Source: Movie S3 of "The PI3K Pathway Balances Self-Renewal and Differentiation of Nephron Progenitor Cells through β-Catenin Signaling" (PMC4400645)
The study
The authors culture embryonic mouse kidneys with small-molecule inhibitors and ask how PI3K and other signalling pathways affect nephron progenitor cells, which either self-renew or differentiate into nephrons.

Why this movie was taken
To compare β-catenin signalling over time under single and combined drug treatments. Six E12.5 kidneys are shown, one per panel. Top row: Control, Ly294002 (PI3K inhibitor), LDN-193189 (BMP receptor blocker). Bottom row: CHIR (GSK3β inhibitor, used to activate β-catenin signalling), CHIR + Ly294002, CHIR + LDN-193189. Grey is bright field; green is nuclear H2B-GFP from the TCF/Lef::H2B-GFP reporter of β-catenin activity. (The legend's text names Six2CreGFP;tdRFP kidneys instead, but its heading and the related figure say TCF/Lef::H2B-GFP.) The red box marks the region magnified in the GFP-only inset: a single ureteric bud tip and the surrounding nephron progenitor cells. Images every 20 min; printed clock 0 to 2840 min. Scale bars 250 µm (main), 100 µm (insets).

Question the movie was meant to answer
Where, when and how strongly does the reporter signal appear in each condition, and how do the labelled cells behave?

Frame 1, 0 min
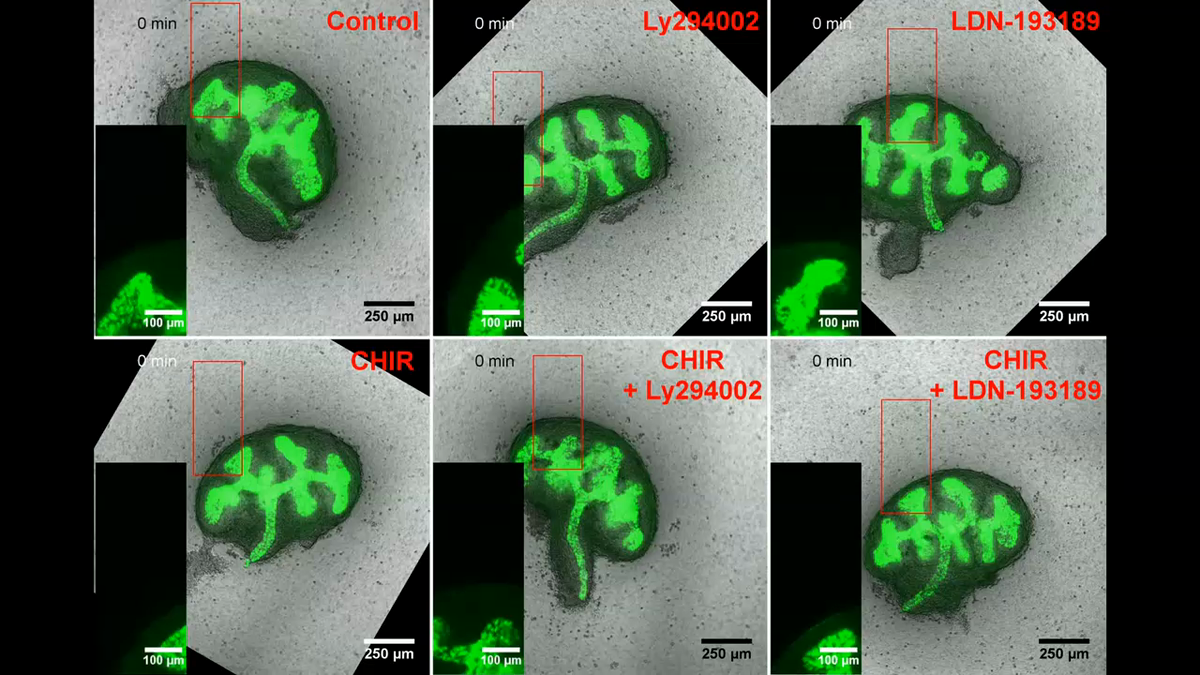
Each E12.5 kidney is a branching epithelial tree, the ureteric bud, growing into mesenchyme. Nephron progenitors cap its tips, and their signals, including GDNF, drive branching. In return, bud-derived Wnt9b acts through β-catenin in the progenitors, supporting renewal in some contexts and, when stronger, pushing cells to condense and become epithelial nephrons. The experiment asks whether PI3K or BMP input alters that response: CHIR blocks GSK3β, so β-catenin should escape degradation and drive TCF/Lef targets without needing more Wnt, while Ly294002 or LDN-193189 removes the other input.

At the start, β-catenin reporter activity is concentrated in the ureteric epithelium of all six kidneys. The branches and tips are filled with H2B-GFP, whereas the ureter stalk is more speckled, suggesting more uneven reporter expression there. The mesenchyme around the tips, where the progenitors sit, is almost dark, including in the insets. This bud-restricted pattern fits TCF/Lef::H2B-GFP; a Six2 reporter would mark the caps instead. CHIR-treated kidneys do not yet differ from the others, as expected before new reporter protein has accumulated. Differences in tree shape between kidneys are therefore probably starting variation. Because H2B-GFP is stable, later signal will record accumulated activity and report shutdown poorly.

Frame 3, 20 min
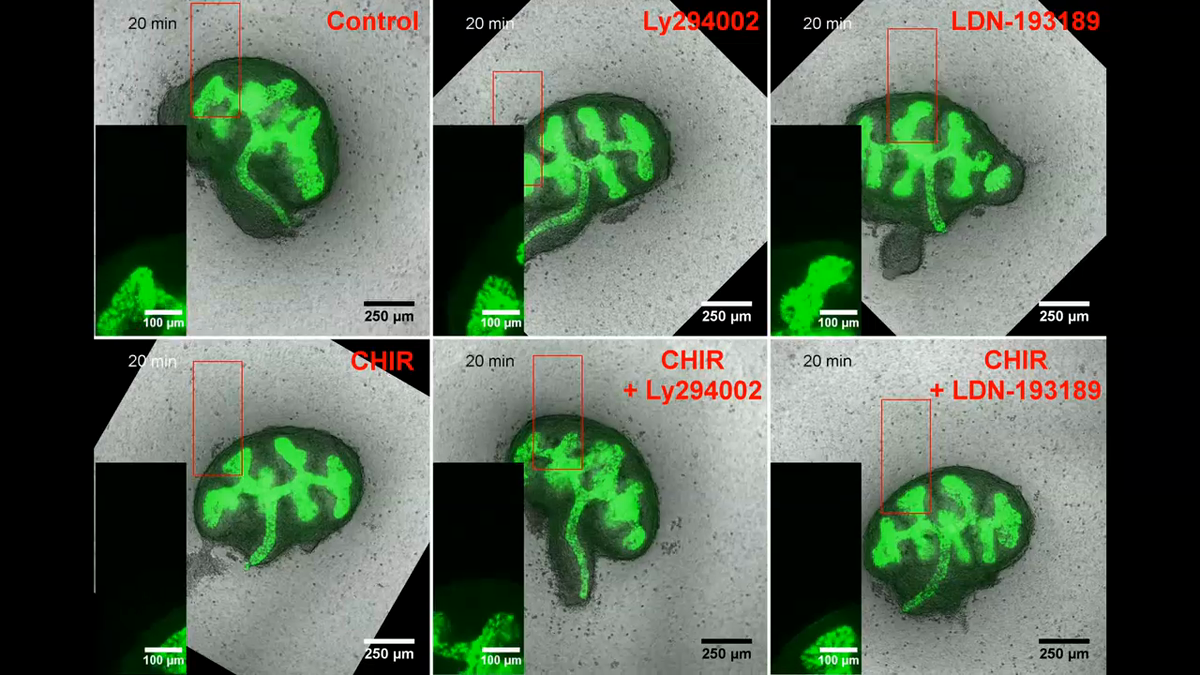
Over these 20 minutes, no treatment has visibly changed where β-catenin reporter activity appears. H2B-GFP still fills the ureteric branches and tips in all six kidneys, while the surrounding progenitor mesenchyme stays nearly dark, including in the three CHIR-treated kidneys. The branching pattern is also unchanged.

That does not mean CHIR has failed to act. GSK3β inhibition can begin sparing β-catenin from degradation within this time, but the reporter lags behind: β-catenin must accumulate and enter the nucleus, the transgene must be transcribed and translated, and the GFP must fold and mature, which typically takes hours. The steady signal under Ly294002 or LDN-193189 alone is equally uninformative, because stable H2B-GFP made earlier would persist even if transcription had fallen. This interval therefore serves as a baseline for judging any later signal in the progenitors.

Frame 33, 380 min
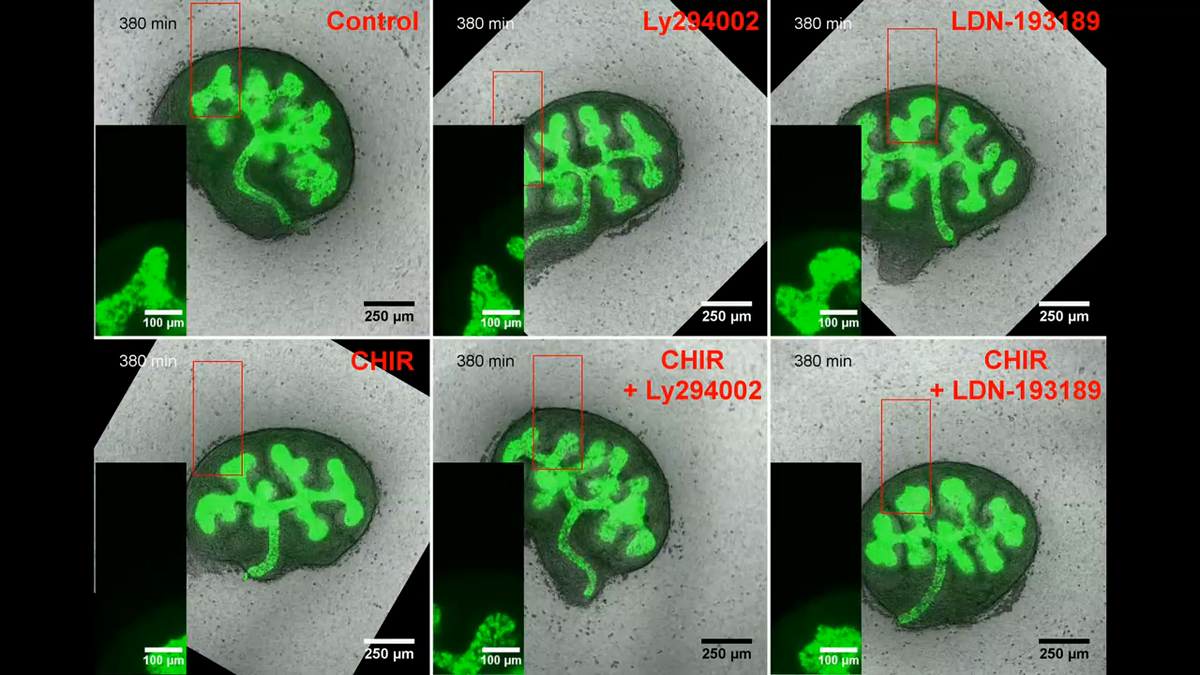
The ureteric tree is remodelling while the nephron progenitors still show no clear β-catenin reporter response. Over six hours the control tips separate into more distinct branches, the LDN-193189 tip rounds into a broad ampulla, and the CHIR + LDN-193189 tip becomes lobed, as buds do before splitting. GDNF–Ret-driven proliferation and cell rearrangement probably underlie this, although flattening of the explants also spreads overlapping branches into view. The boxed Ly294002 tip stays narrow. PI3K acts downstream of Ret, so slowed branching is plausible, but one tip cannot establish it, especially as another tip in that kidney broadens.

H2B-GFP remains confined to the epithelium, and the caps around the tips stay nearly dark even with CHIR, alone or combined. Six hours begins to test the reporter lag but does not exclude β-catenin stabilisation: progenitors may still be building detectable GFP, or their TCF/Lef output may be too weak to register. Neither PI3K nor BMP receptor inhibition has yet visibly changed that response.

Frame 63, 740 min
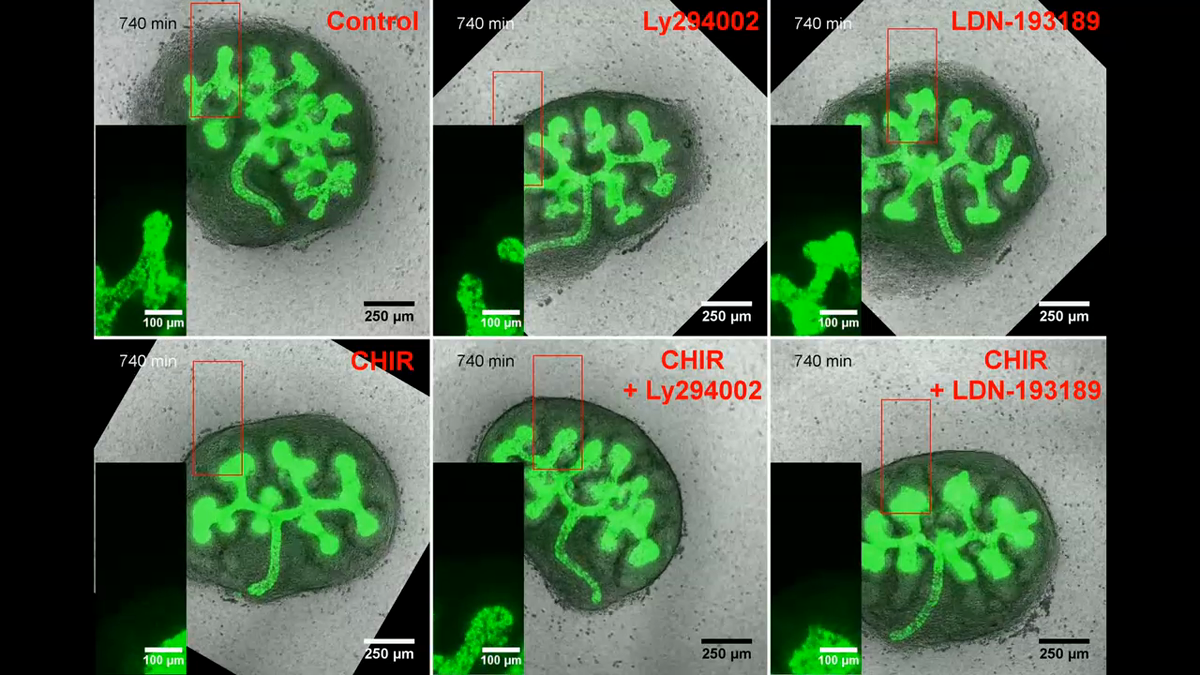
Branching has carried on in control and LDN-193189 and looks slower with CHIR. The boxed LDN-193189 ampulla has split into a two-headed tip on a lengthening stalk, so BMP receptor input is not needed for this division, and control tips have lengthened and separated. The CHIR tips mostly enlarge in place. The lobed CHIR + LDN-193189 tip stays broad and has not resolved into daughter branches, weakening my earlier suggestion that it was about to split. Excess β-catenin may hold tip cells in an undifferentiated state or alter the caps' branching cues, but starting shapes differed.

The mesenchyme is beginning to reorganise. In CHIR + LDN-193189, pale rounded and elongated bodies now stand out beyond the lower branches and beside the ureter stalk, and CHIR alone shows fainter ones. These are probably progenitors starting to condense, ahead of any clear reporter signal in them: the faint haze around CHIR tips is not resolved into labelled nuclei, while H2B-GFP still marks the ureteric epithelium.

Peripheral cells, probably stroma, are spreading outward as a loose fringe in the three kidneys without CHIR, while CHIR-treated margins remain more compact. GSK3β inhibition may increase cohesion or reduce migration.

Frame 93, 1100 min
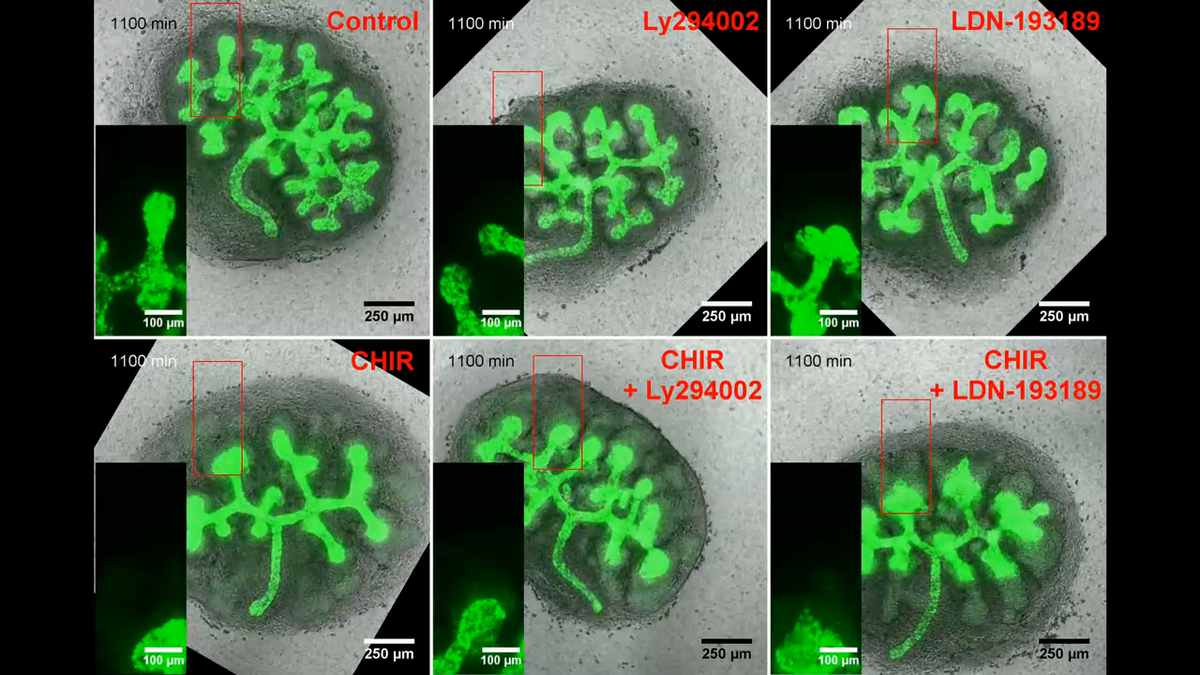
The CHIR-treated mesenchyme is changing as a tissue. The pale bodies that had begun to appear become rounded clumps between and well beyond the bud tips in all three CHIR kidneys, most obviously in CHIR + LDN-193189. They are probably progenitors condensing under raised β-catenin, though bright field cannot identify them. Some carry a faint reporter tint, and a dim halo surrounds the CHIR + LDN-193189 tip in the inset. This may be the start of progenitor TCF/Lef output, but it remains far below bud level and is not resolved into nuclei.

Without CHIR, rounded bodies form in a different place, tucked into the crooks of the branches, most clearly with LDN-193189. They are probably early nephrons, and a weak reporter patch has appeared beside the boxed LDN-193189 tip where one would form.

Control branches keep dividing, and tips in Ly294002 and LDN-193189 lengthen and curve, whereas CHIR trees add few branches, consistent with disrupted bud–progenitor signalling.

My earlier link between CHIR and compact margins needs correcting: CHIR and CHIR + LDN-193189 explants now spread too. Only CHIR + Ly294002 keeps a sharp edge, so combined inhibition may restrain peripheral migration, although one explant cannot establish that.

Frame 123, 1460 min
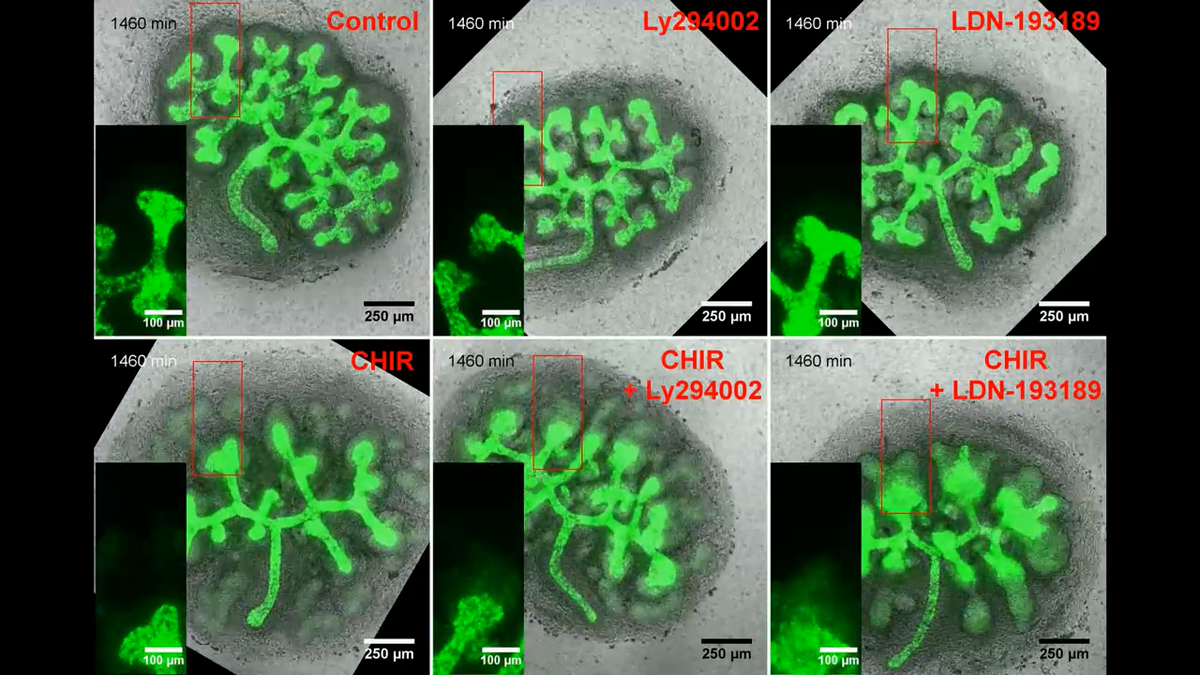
Mesenchymal cells exposed to CHIR now appear to be producing β-catenin reporter, most strongly when BMP receptors are also blocked. In CHIR + LDN-193189, the halo around the boxed tip widens and brightens gradually, and large rounded aggregates beside other branches acquire signal, beginning about 1340 min in one that lies apart from the bud. Because that aggregate is detached, bud glare alone is an unlikely explanation. CHIR + Ly294002 shows a weaker halo and several faint clumps, while CHIR alone has many clumps but an almost dark inset. These are probably progenitors condensing as stabilised β-catenin drives TCF/Lef output. BMP or PI3K input may limit that response, though one kidney per treatment cannot settle it, and aggregation alone does not show epithelialisation.

Without CHIR, no labelled mass forms around the tips, but the mesenchyme is not wholly silent. A speckled, moderately labelled patch has grown beside the boxed LDN-193189 tip, and a dimmer one hangs from the underside of the boxed Ly294002 tip, both where early nephrons form. The boxed control tip widens into a T, beginning to divide. CHIR trees add little.

The CHIR + Ly294002 margin has now loosened and spread, so its earlier sharp edge reflected a delay at most, not a lasting block to migration.

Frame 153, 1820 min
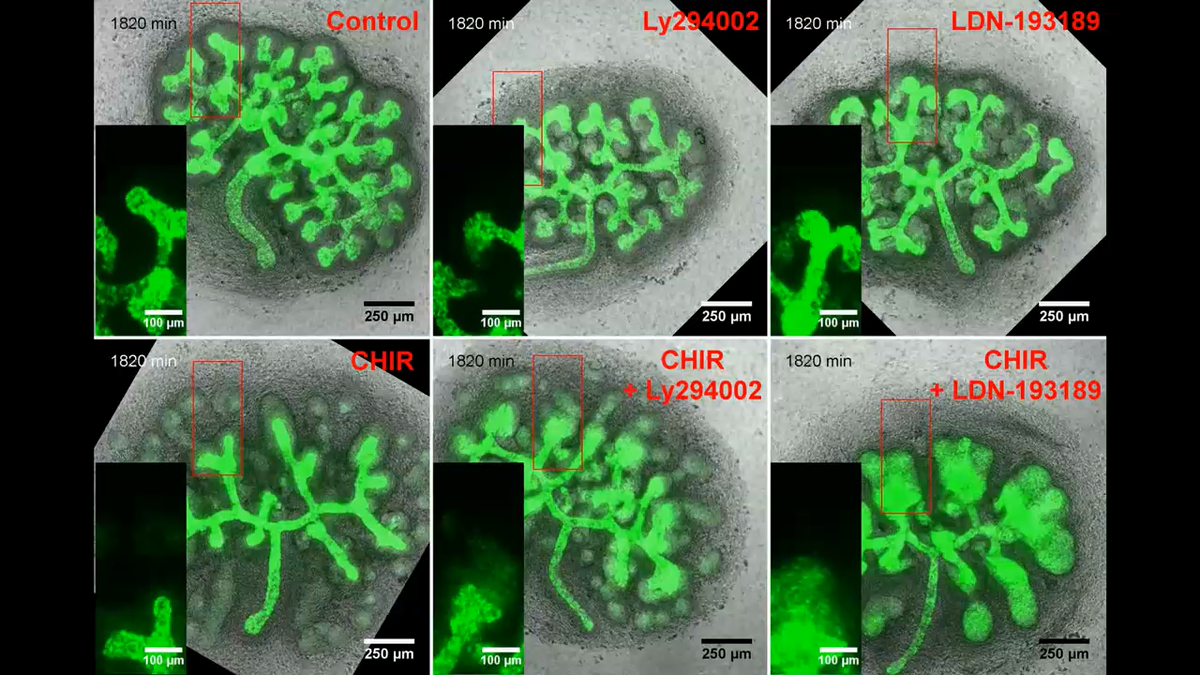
In CHIR + LDN-193189, β-catenin output in the mesenchyme has risen steadily from a halo to a strong signal. The masses around the tips and the aggregates beside them now approach bud brightness, and their grainy texture suggests many labelled nuclei. They have also enlarged until neighbours abut, so progenitors are probably proliferating or being retained as well as accumulating stable H2B-GFP. BMP receptor signalling may normally limit how strongly these cells respond to stabilised β-catenin; in nephrons of other cultured kidneys, blocking BMP receptors extends TCF/Lef activity beyond the distal end (PMC4337611).

CHIR + Ly294002 responds less: the boxed halo extends farther beyond the tip, and peripheral clumps become discrete and modestly labelled. CHIR alone forms similar rounded clumps with only faint reporter, so aggregation does not require the strongest TCF/Lef output. Its boxed bud has nevertheless pushed out a narrow finger, so CHIR slows branching without abolishing it.

Without CHIR, control tips continue to divide. The rounded bodies in the crooks of Ly294002 and LDN-193189 branches, probably early nephrons, are mostly dim but not empty: LDN-193189 bodies contain scattered labelled nuclei, and in Ly294002 the label fades away from the bud. Neither inhibitor alone reproduces the massive response.

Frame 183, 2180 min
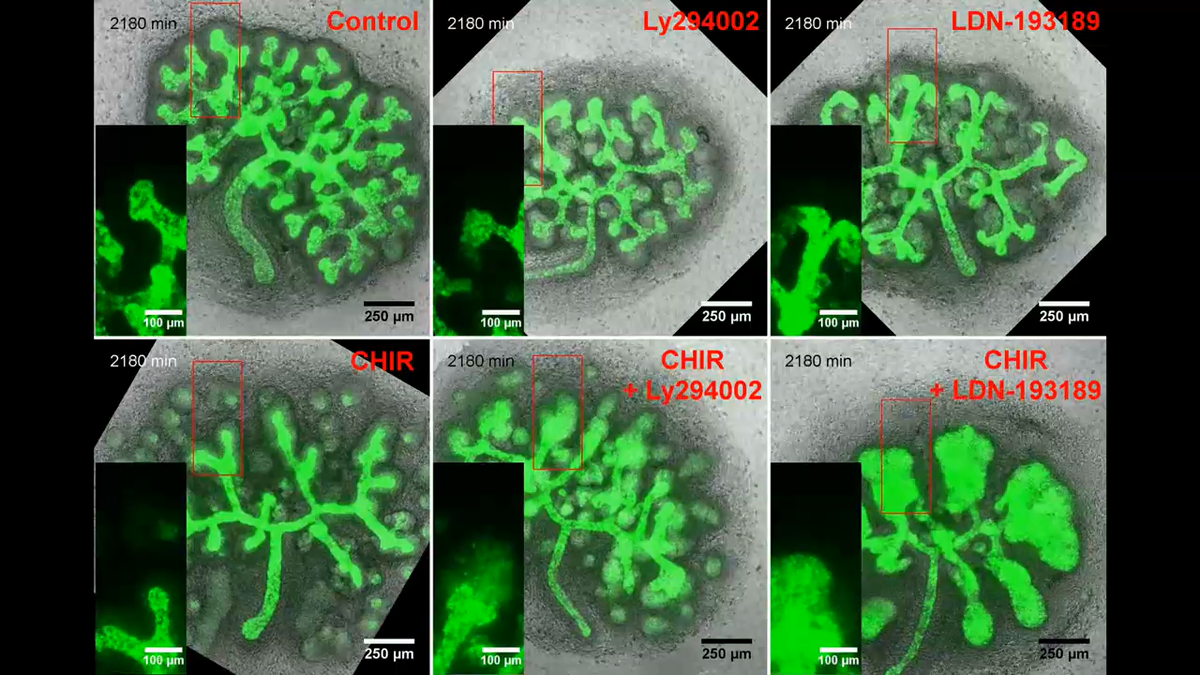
Progenitor-like cells in CHIR + LDN-193189 are still building up β-catenin reporter. Over six hours the patchy masses around the tips fill in until the buds inside them are hard to distinguish, and separate lobes merge. Their outlines expand only modestly, so rising H2B-GFP per cell probably contributes more than growth, although near-saturated signal hides how far output has climbed. The surrounding spread cells stay dark despite bathing in the same drugs, so cell identity, not just GSK3β inhibition, probably decides which cells respond. One lower aggregate that looked detached now appears continuous with a branch, so some of these bodies may cap bud tips.

CHIR + Ly294002 follows more slowly: its boxed halo brightens and extends, and more clumps become labelled. With CHIR alone, clumps become rounder and more distinct; most remain faint, but about a dozen now hold a small brighter spot where none stood out six hours earlier.

Without CHIR, buds keep elongating and curving around rounded bodies that are probably developing nephrons. These carry far less reporter than CHIR aggregates with LDN-193189, in scattered nuclei or tapering from the bud, as expected if output in normal nephrons is strongest at the end joining the bud and falls steeply away from it (PMC4337611).

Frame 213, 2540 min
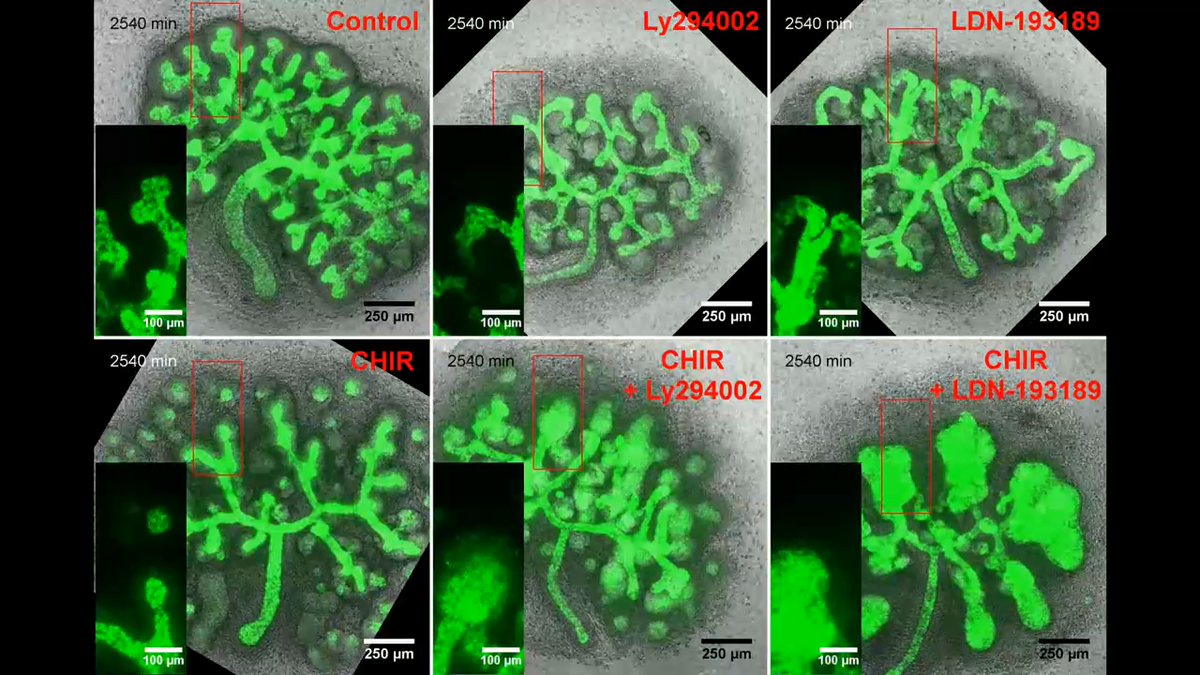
CHIR alone is now giving a clearer β-catenin response, but in aggregates set apart from the bud rather than in a cap around it. In the inset, one side of a larger pale body beyond the bud tip goes from a faint spot to a discrete labelled cluster about 70 µm across, brightening gradually with dark tissue between it and the tip. Labelled peripheral aggregates increase from about 12 to 19, often with signal in only part of the body, so perhaps only some of their cells have strong TCF/Lef output. These are probably progenitors that left the cap to condense as pretubular aggregates, though that needs markers.

With Ly294002 added, the signal stays attached to the tip: the boxed halo fills into a denser mass, and separate clumps brighten as well. The large CHIR + LDN-193189 masses change little, their signal being near saturation. BMP or PI3K inhibition may therefore alter where and how early progenitors respond, not simply permit a response.

Without CHIR, no such masses form, and nephron-like bodies keep only patchy label. Ly294002 and LDN-193189 tips thin and curve, and the boxed Ly294002 tip has dimmed since about 1460 min. Proliferation may be diluting its H2B-GFP, or PI3K loss may be lowering new output.

